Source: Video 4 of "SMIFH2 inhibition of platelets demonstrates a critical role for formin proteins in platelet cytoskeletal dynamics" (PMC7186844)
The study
The authors treat washed mouse and human platelets with SMIFH2, a small molecule that inhibits the FH2 domains of formins (actin-assembling proteins), and examine platelet shape, actin and microtubules.

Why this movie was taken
It is an example of live imaging of treated platelets, to be compared with control movies. Platelets from a Lifeact-GFP mouse (F-actin label), loaded with SiR-Tubulin (microtubule label) and pretreated with 5 µM SMIFH2, are put on a fibrinogen-coated coverslip. Four panels: merge (upper left), F-actin (upper right), microtubules (lower left), morphology in transmitted light (lower right). In the merge, green matches the F-actin panel; the tubulin colour is not stated. All frames are one focal plane over time. The printed clock runs from 00:00 to 29:55, read as min:sec. There is no scale bar.

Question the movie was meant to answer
How do the shape, F-actin and microtubules of SMIFH2-treated platelets behave over time on fibrinogen?

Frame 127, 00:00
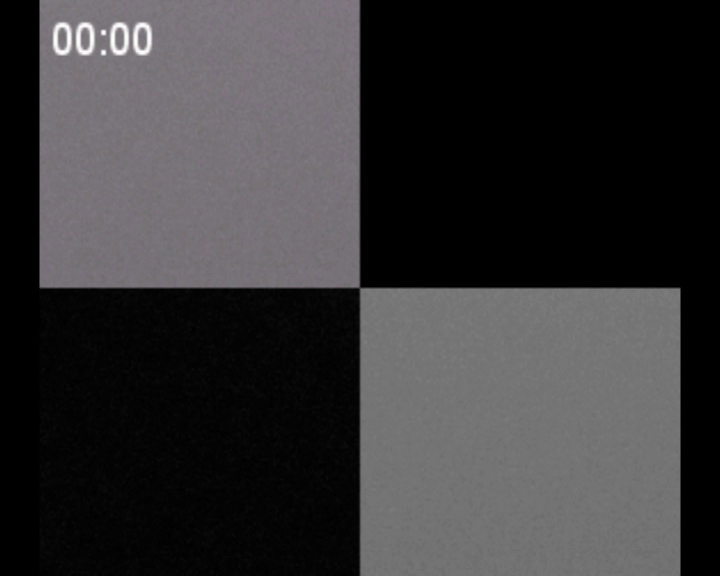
Platelets are small anucleate cells that circulate as discs, held in shape by a marginal band of coiled microtubules and a spectrin-actin membrane skeleton. On fibrinogen, they attach through integrin αIIbβ3, whose outside-in signalling drives actin assembly into filopodia, nodules and lamellipodia while the microtubule ring is rearranged. In other work, Arp2/3 builds the branched actin of lamellipodia, whereas formins nucleate and elongate unbranched filaments through their FH2 domains. Several formins also bind or stabilise microtubules, so they could link the two networks. SMIFH2 should block FH2-driven assembly, and this movie asks how platelets pretreated with 5 µM then handle contact, spreading and their tubulin ring. In other work the drug also inhibits myosins: non-muscle myosin 2A at higher doses, but some other types more efficiently than formins (PMC8121067), so a defect would not point to formins alone.

At the start, no platelet has settled in the imaged area: transmitted light shows no cell outline, and neither Lifeact-GFP nor SiR-Tubulin marks any structure. The platelets are probably still sedimenting above the focal plane, so the empty field says nothing yet about drug action. It does mean that any cell arriving later can be followed from near its first contact with fibrinogen.

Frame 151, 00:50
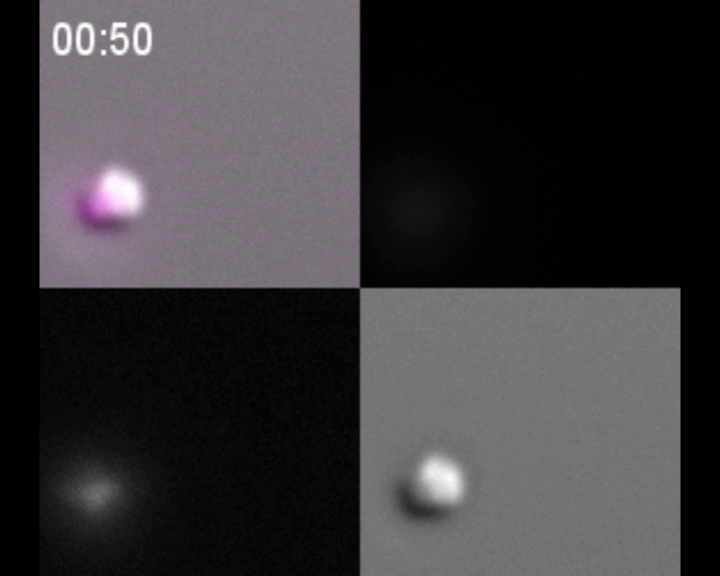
The first platelet has come down close to the fibrinogen, but it does not yet hold on firmly. It first appears at about 00:40 and shifts by roughly its own diameter over the next ten seconds, so αIIbβ3 has probably formed few or no load-bearing bonds, and convection or diffusion can still carry the cell along. Transmitted light shows a compact, rounded body with no filopodia or lamellipodium. That fits a cell that has barely touched the ligand and cannot yet be credited to SMIFH2.

SiR-Tubulin gives one blurred patch rather than a resolved marginal band, and Lifeact-GFP only a faint, wide halo. Both suggest that the platelet lies partly above the focal plane, so the fainter Lifeact signal at 00:50 need not mean actin loss, and a coiled ring could still be present. The markers sit slightly off the cell body, probably because it moved between sequential exposures. Its arrival supports the earlier idea that platelets were still settling.

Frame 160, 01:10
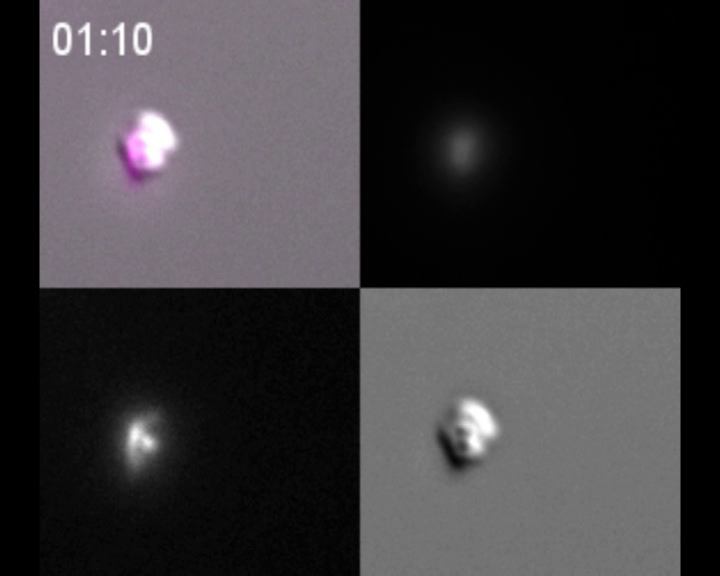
The platelet has probably made its first holding contacts with fibrinogen. It keeps drifting until about 01:00, turns and shifts once more by 01:05, then stays in the same place and orientation through 01:10. A few αIIbβ3 bonds could produce such an arrest, but five seconds cannot show stable adhesion. The drug has evidently not prevented this first capture.

As the cell settles, its smooth, round outline becomes angular and lumpy, with no clear filopodia or lamellipodium. Early activation could cause this, though a tilted cell coming into focus would look similar. SiR-Tubulin now resolves a bent, branched-looking bundle, probably a folded or obliquely viewed marginal band; its changing form during the drift fits tumbling better than rapid remodelling. Lifeact-GFP brightens but stays diffuse, so closer focus may explain the gain without new actin assembly. A smaller marker offset persists in the stationary cell, so motion explains only part of the mismatch noted earlier.

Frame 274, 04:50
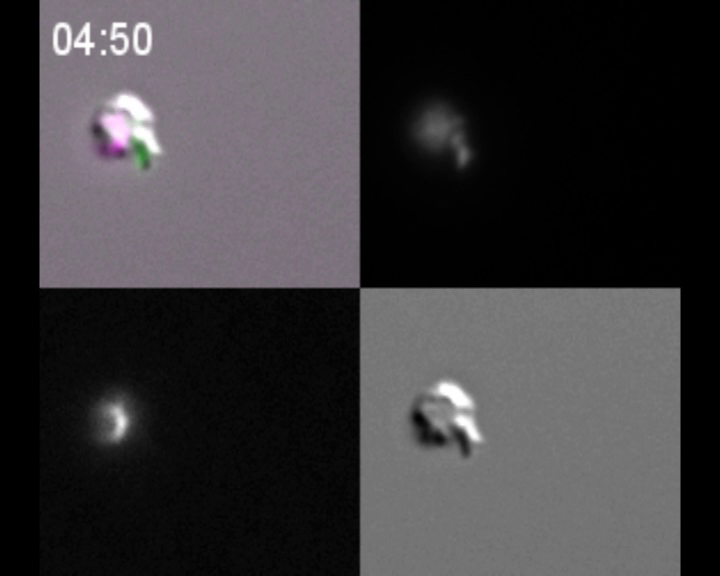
The platelet has begun to activate on fibrinogen and assembles actin on one side despite SMIFH2. A short, blunt protrusion starts at about 02:30, is distinct by 03:00 and lengthens slightly by 04:50. Lifeact-GFP marks a spot at its tip from the outset and then a short chain within it, whereas the body stays diffuse. αIIbβ3 signalling probably drives this assembly through Arp2/3, or through formins that 5 µM leaves active. The protrusion could be a thick filopodium or a narrow lamellipodial tongue, and its actin looks sharper partly because it lies nearer the glass. No lamellipodium surrounds the cell.

SiR-Tubulin changes from a branched bundle to a smooth crescent, mostly by 03:00, and stays within the body. The crescent could be one side of a tilted marginal band; reorientation may explain the change as well as bending or coiling.

The arrest noted at 01:10 was only partial: the body creeps by less than half its diameter, about half of that before 01:45 and most of the rest by 03:00. It then largely holds as the protrusion adds probable anchorage.

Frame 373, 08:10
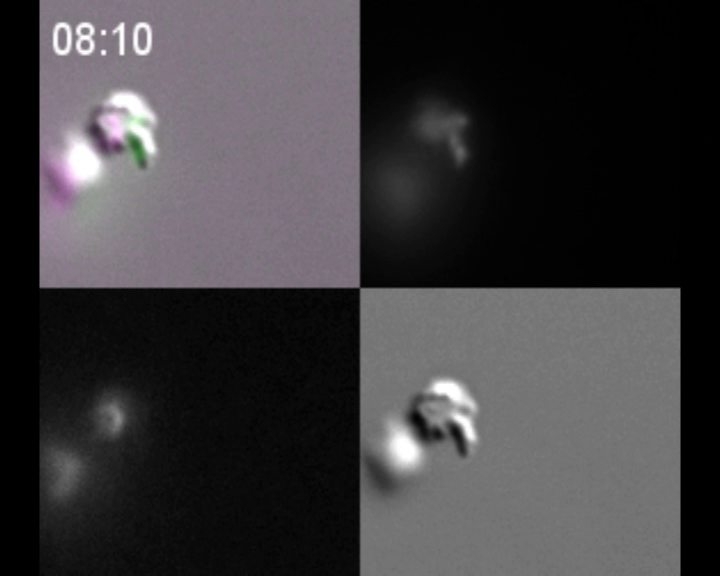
The first platelet stays anchored and remodels its actin locally, but hardly spreads. Its body and blunt protrusion keep their place and the protrusion its length. From about 05:30, Lifeact-GFP also marks a short arm near the protrusion's base, so by 08:10 actin forms a small fork, and the adjoining cell edge looks slightly fuller. This is probably a second contact site or the start of a narrow lamellipodial edge, so some assembly continues under SMIFH2. Without the control movie, the slow, one-sided response cannot be assigned to the drug.

SiR-Tubulin still stays within the body, but its crescent dims gradually and by 08:10 looks more like a small, open hook. The band may be coiling or tilting; bleaching could explain the dimming, since Lifeact-GFP fades too, so microtubule loss is not shown.

By 08:10 a second platelet has arrived beside the first. It is blurred and its markers are offset, so it is probably still settling, and adhesion between the two cells is not shown.

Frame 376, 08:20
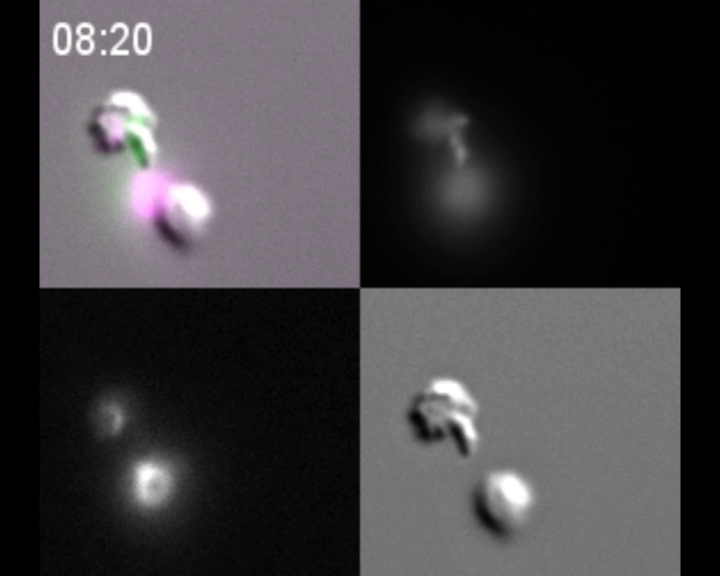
The second platelet is still being carried over the surface, and no bond yet holds it to the fibrinogen or to its neighbour. It travels about two body diameters in ten seconds at a fairly even pace, passing the tip of the first platelet's protrusion without visibly slowing or bending it. It probably slides just above that tip, so any integrin-fibrinogen contacts are too brief or too few to stop it.

Its outline sharpens while it stays smooth and rounded, and SiR-Tubulin resolves into a bright ring with a darker centre, as expected for a marginal band seen nearly face-on. This cell therefore still had a ring-like microtubule array after SMIFH2 pretreatment, though blur hides its coiling. Approach to focus or rotation can explain the brightening without new polymer. Lifeact-GFP stays diffuse, and both markers trail the body along its path, supporting motion between exposures.

The first platelet remains anchored, its actin fork and tubulin hook essentially unchanged.

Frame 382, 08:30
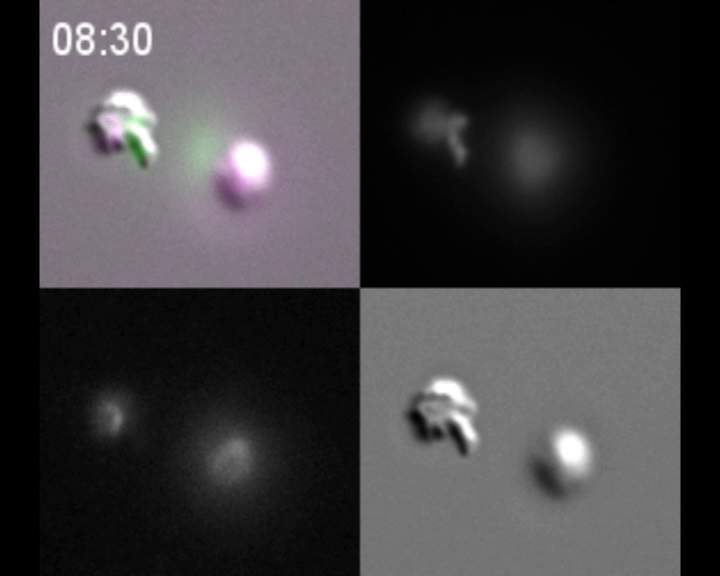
The second platelet leaves the fibrinogen without having been captured, so its brief approach produced no load-bearing αIIbβ3 bonds. It moves roughly one body diameter every five seconds, first back alongside the first platelet's protrusion and then sharply away from it. That turn fits diffusion or irregular convection better than the steady carriage implied at 08:20; Brownian motion alone can move a free cell of about 2 µm this far. Such wandering is not evidence that SMIFH2 impairs adhesion.

The cell also rises or tilts out of focus: its outline softens, SiR-Tubulin goes from a ring to a dim, smeared patch, and Lifeact-GFP spreads into a wide, weak halo. Within ten seconds, these changes are better explained by defocus and tumbling than by microtubule or actin disassembly, so its marginal band is probably still intact.

The first platelet does not move, and its actin fork and tubulin hook show no clear change, so the close passage neither dislodged nor visibly stimulated it.

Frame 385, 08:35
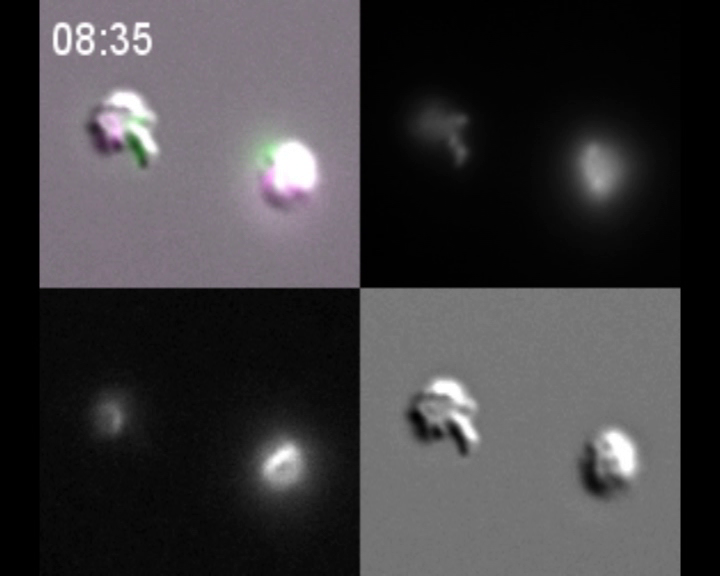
The second platelet drops back to the fibrinogen and has probably almost come to rest, and may be making its first contacts there. It still covers most of a body diameter in these five seconds, about as much as in the steps before. Its Lifeact-GFP, tubulin and body now nearly coincide, however, as expected if it has stopped by the time they are recorded. New αIIbβ3 bonds could brake it, but so could a chance pause in diffusion; one frame cannot show capture. The departure described at 08:30 was therefore only a brief lift or tilt.

SiR-Tubulin again resolves a closed ring, brighter along one side, probably a tilted marginal band. Its recovery within five seconds supports the earlier view that defocus had hidden an intact band. Lifeact-GFP also brightens and tightens but forms no distinct filopodium or nodule, so better focus explains it without new assembly. The lumpier outline could be early activation or simply sharper surface detail.

The first platelet stays anchored, with its actin fork and tubulin hook essentially unchanged.

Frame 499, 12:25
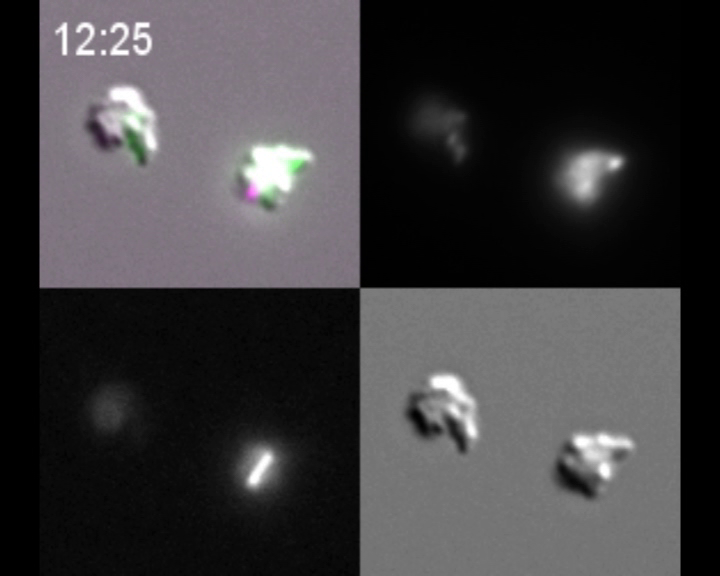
The second platelet has been captured and is now activating, still able to assemble actin under SMIFH2. It creeps by only about a third of its diameter after 08:35, which supports the first contacts suggested then. Lifeact-GFP gathers into spots in the body, one from about 08:50 and several by 09:30. A blunt protrusion then emerges from about 10:30 and has a bright actin tip by 11:40, while the outline becomes knobbly. No broad lamellipodium forms.

Its SiR-Tubulin ring narrows progressively to a straight bar by 11:10 and does not enter the protrusion. The bar is as long as the ring was wide. A ring squeezed flat without losing length would end up roughly half as long again as it was wide, so the anchored disc is more likely tipping edge-on, though contractile force could squeeze a band that also folds.

In the first platelet, the gap beside the protrusion fills, probably by a small web of membrane. Its tubulin hook fades into a faint, even disc. Bleaching down to a residual haze, defocus or microtubule disassembly could each leave that picture.

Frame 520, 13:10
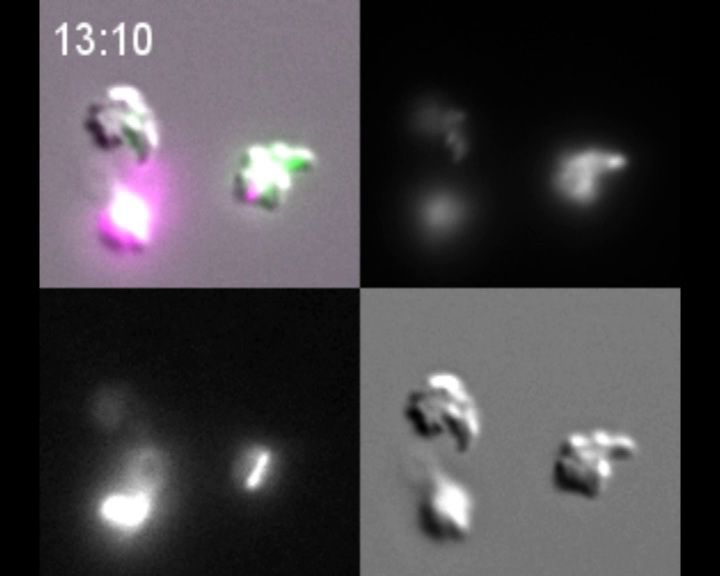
A third platelet comes down beside the first, still mobile and not visibly captured. By 13:00 it lies against the first cell, and its SiR-Tubulin ring trails the body by only about a quarter of a diameter. By 13:10 it has moved on below the first cell's protrusion, with body, tubulin and Lifeact-GFP nearly coinciding, so it may be slowing. A fainter tubulin patch next to it could be motion blur or another platelet above focus. The ring at 13:00 shows another marginal band present after SMIFH2. Its strong signal, against the first platelet's faint disc, fits bleaching of the older cell but could also reflect microtubule loss there or uneven dye loading.

The second platelet remains anchored. By 13:10 its protrusion becomes more finger-like, with Lifeact-GFP along it as well as at its tip, so actin assembly probably continues. Its tubulin bar stays the same length, but turns slightly and shows a faint rounded haze on one side, as expected if the rest of a tipped ring lies out of focus. The first platelet is essentially unchanged.

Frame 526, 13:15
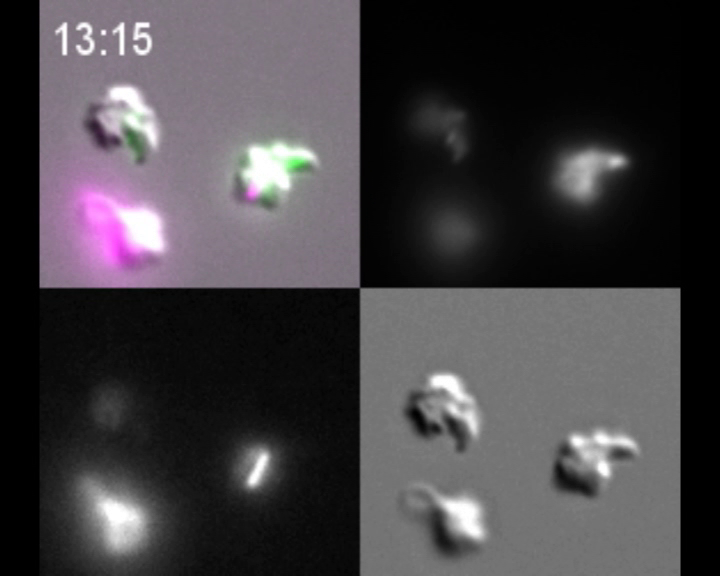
The third platelet is still swinging and turning over the fibrinogen, so it is not yet firmly held, and it appears to carry a thin-necked appendage. Transmitted light now shows a pale loop joined to the compact body by a narrow neck, and SiR-Tubulin tapers from the body toward it. The faint tubulin patch seen at 13:10 lay on a different side, so it was probably this appendage swinging with the cell rather than simple motion blur.

A tubulin-bearing loop on a stalk would fit a barbell-shaped proplatelet, a form in which two platelet-like ends share a microtubule bundle. A small platelet loosely attached, or a membrane tether, remains possible. It appears too soon after arrival for contact with fibrinogen to have shaped it, although the cell was pretreated, so an effect of SMIFH2 before arrival cannot be excluded.

The body moves less than half its diameter, but its markers separate again and blur, suggesting motion and defocus rather than polymer loss. The two anchored platelets show no clear change.

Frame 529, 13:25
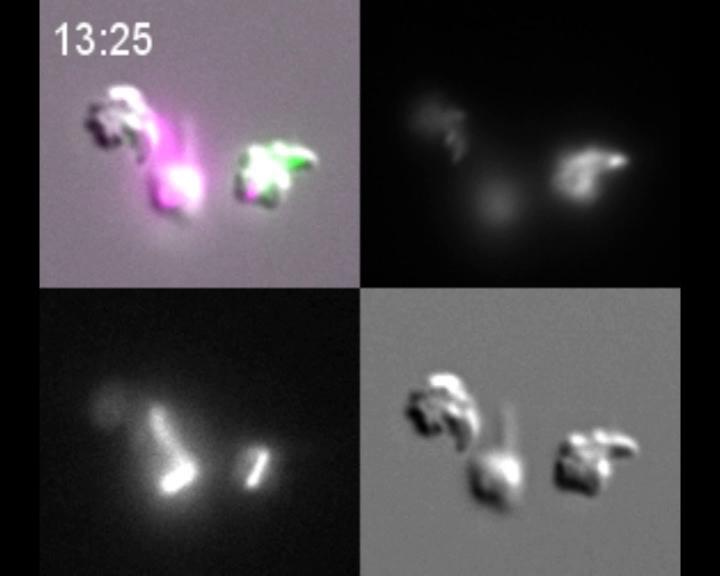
The third platelet is still tumbling over the fibrinogen, and its appendage now proves to contain microtubules. At 13:20, SiR-Tubulin resolves a closed loop, about as wide as the second platelet's bar is long, running without a visible break into a thick curved bundle in the body. By 13:25 the loop is gone and a dimmer straight shaft meets a bright short bar at an angle. Five seconds favours rotation to an edge-on view over disassembly. This strengthens the barbell-proplatelet reading and argues against a bare membrane tether, though two platelets stuck together could look similar.

The body moves about one diameter in all, ending between its anchored neighbours, and its markers still separate, so firm αIIbβ3 capture is not shown. Lifeact-GFP stays faint and diffuse, with no distinct actin structure. The two anchored platelets hardly change.

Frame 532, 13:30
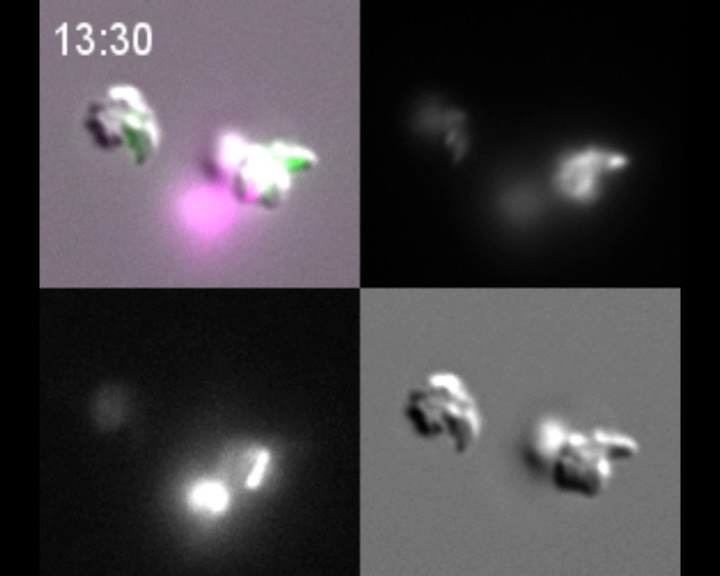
The third platelet is still free and tumbling, and has now swung up against the second platelet's side without showing that it adheres to either the neighbour or the fibrinogen. In transmitted light its rounded body shifts by most of one diameter in five seconds. Its SiR-Tubulin and faint Lifeact-GFP nearly coincide with each other but lie most of a diameter from the body, off the direct path. The cell probably swerved between exposures, although the markers and transmitted light could be emphasising different ends of an elongated, tilted cell.

The microtubule shaft and angled bar collapse into one compact, very bright spot, with weak haze reaching toward the second platelet. Such fast loss of length fits a shaft swinging toward the viewing axis, which stacks its polymer in projection, better than disassembly. The barbell-proplatelet reading remains possible, but this frame adds no support because no appendage is resolved.

The second platelet keeps its tubulin bar and actin-tipped protrusion, and the first is also unchanged, so contact has triggered no visible response.

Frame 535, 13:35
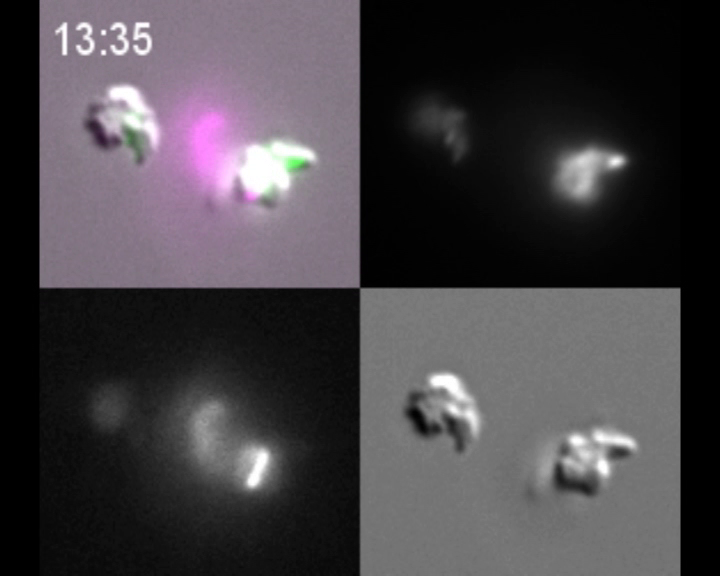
The third platelet has lifted away from the fibrinogen, so its brush against the second platelet formed no lasting bond with either the cell or the surface. Within five seconds its body in transmitted light fades to a faint shadow beside the second platelet and its weak Lifeact-GFP is lost in the background, as expected if it rises above focus. A free cell doing this says nothing about SMIFH2 and adhesion.

Its compact SiR-Tubulin spot gives way to a dim, curved band well over the length of the second platelet's bar. The shaft has probably swung back toward the image plane, which supports the 13:30 view that the spot was polymer seen end-on. An elongated bundle still suits a barbell proplatelet, but defocus and motion blur could stretch a tilted ring.

The second platelet keeps its bar, actin-tipped protrusion and the rounded haze beside the bar, so some of the haze linked to the third cell at 13:30 probably belongs to the second's own tipped ring. The first is unchanged.

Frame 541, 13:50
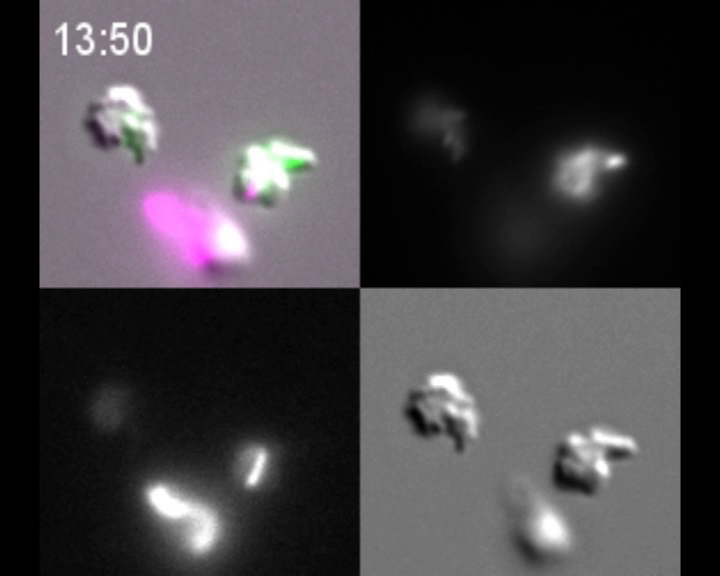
The third platelet sinks back toward the fibrinogen, so its lift at 13:35 was brief, and it keeps tumbling without being captured. Its body returns between the anchored cells by 13:40, brushes the second platelet at 13:45, then moves just clear of it by 13:50.

The rotation now gives the best evidence that this cell has two microtubule-rich ends. At 13:40, SiR-Tubulin shows one end as a sharp hook and the other as a hazy disc, probably higher up. Both blur into adjoining lobes at 13:45, while transmitted light shows a tapered tail. By 13:50, an S-shaped bundle about twice as long as the second platelet's bar joins the ends without a visible break. A single tilted ring is now less likely than a barbell proplatelet, one of the forms taken by preplatelets, which in other work mature by twisting and then severing their tubulin bundle (PMC7614665). Two attached platelets remain possible.

Lifeact-GFP stays faint and diffuse here, with no resolved actin structure. The anchored platelets hardly change.

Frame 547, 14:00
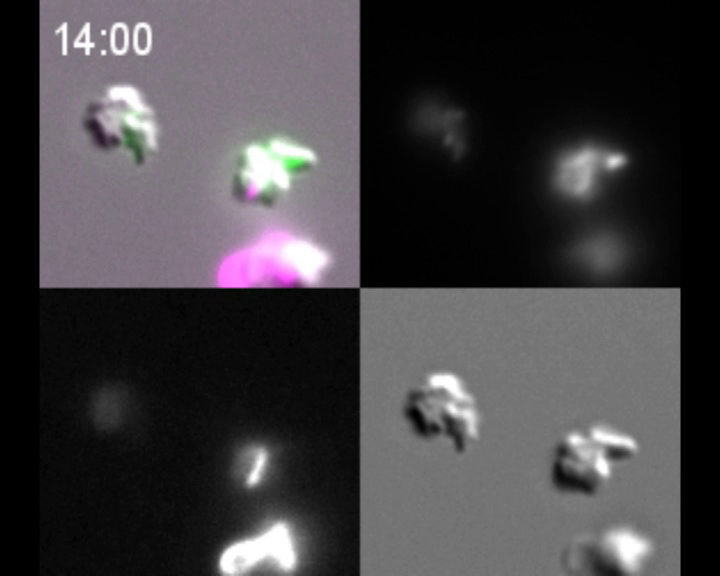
The third platelet keeps sliding and tumbling without capture, passing close beside the second platelet and on toward the edge of the imaged area. Its body moves a little over half a diameter in each five-second step, so neither its neighbour nor αIIbβ3 bonds to fibrinogen visibly stop it.

SiR-Tubulin fades to a hazy, bent patch at 13:55, then returns very bright at 14:00. That recovery fits defocus and rotation, not microtubule loss and regrowth. The polymer now forms a small loop at one end, continuous with a thicker, wedge-shaped mass. Transmitted light shows a similar pale loop beside the compact body, displaced by about half a diameter, probably by motion between exposures. This supports the 13:15 and 13:20 views of a microtubule-lined appendage. An unequal barbell proplatelet remains likely, though two attached platelets are not excluded.

Lifeact-GFP brightens but stays diffuse, so better focus explains it without new actin assembly. The anchored platelets show no clear change.

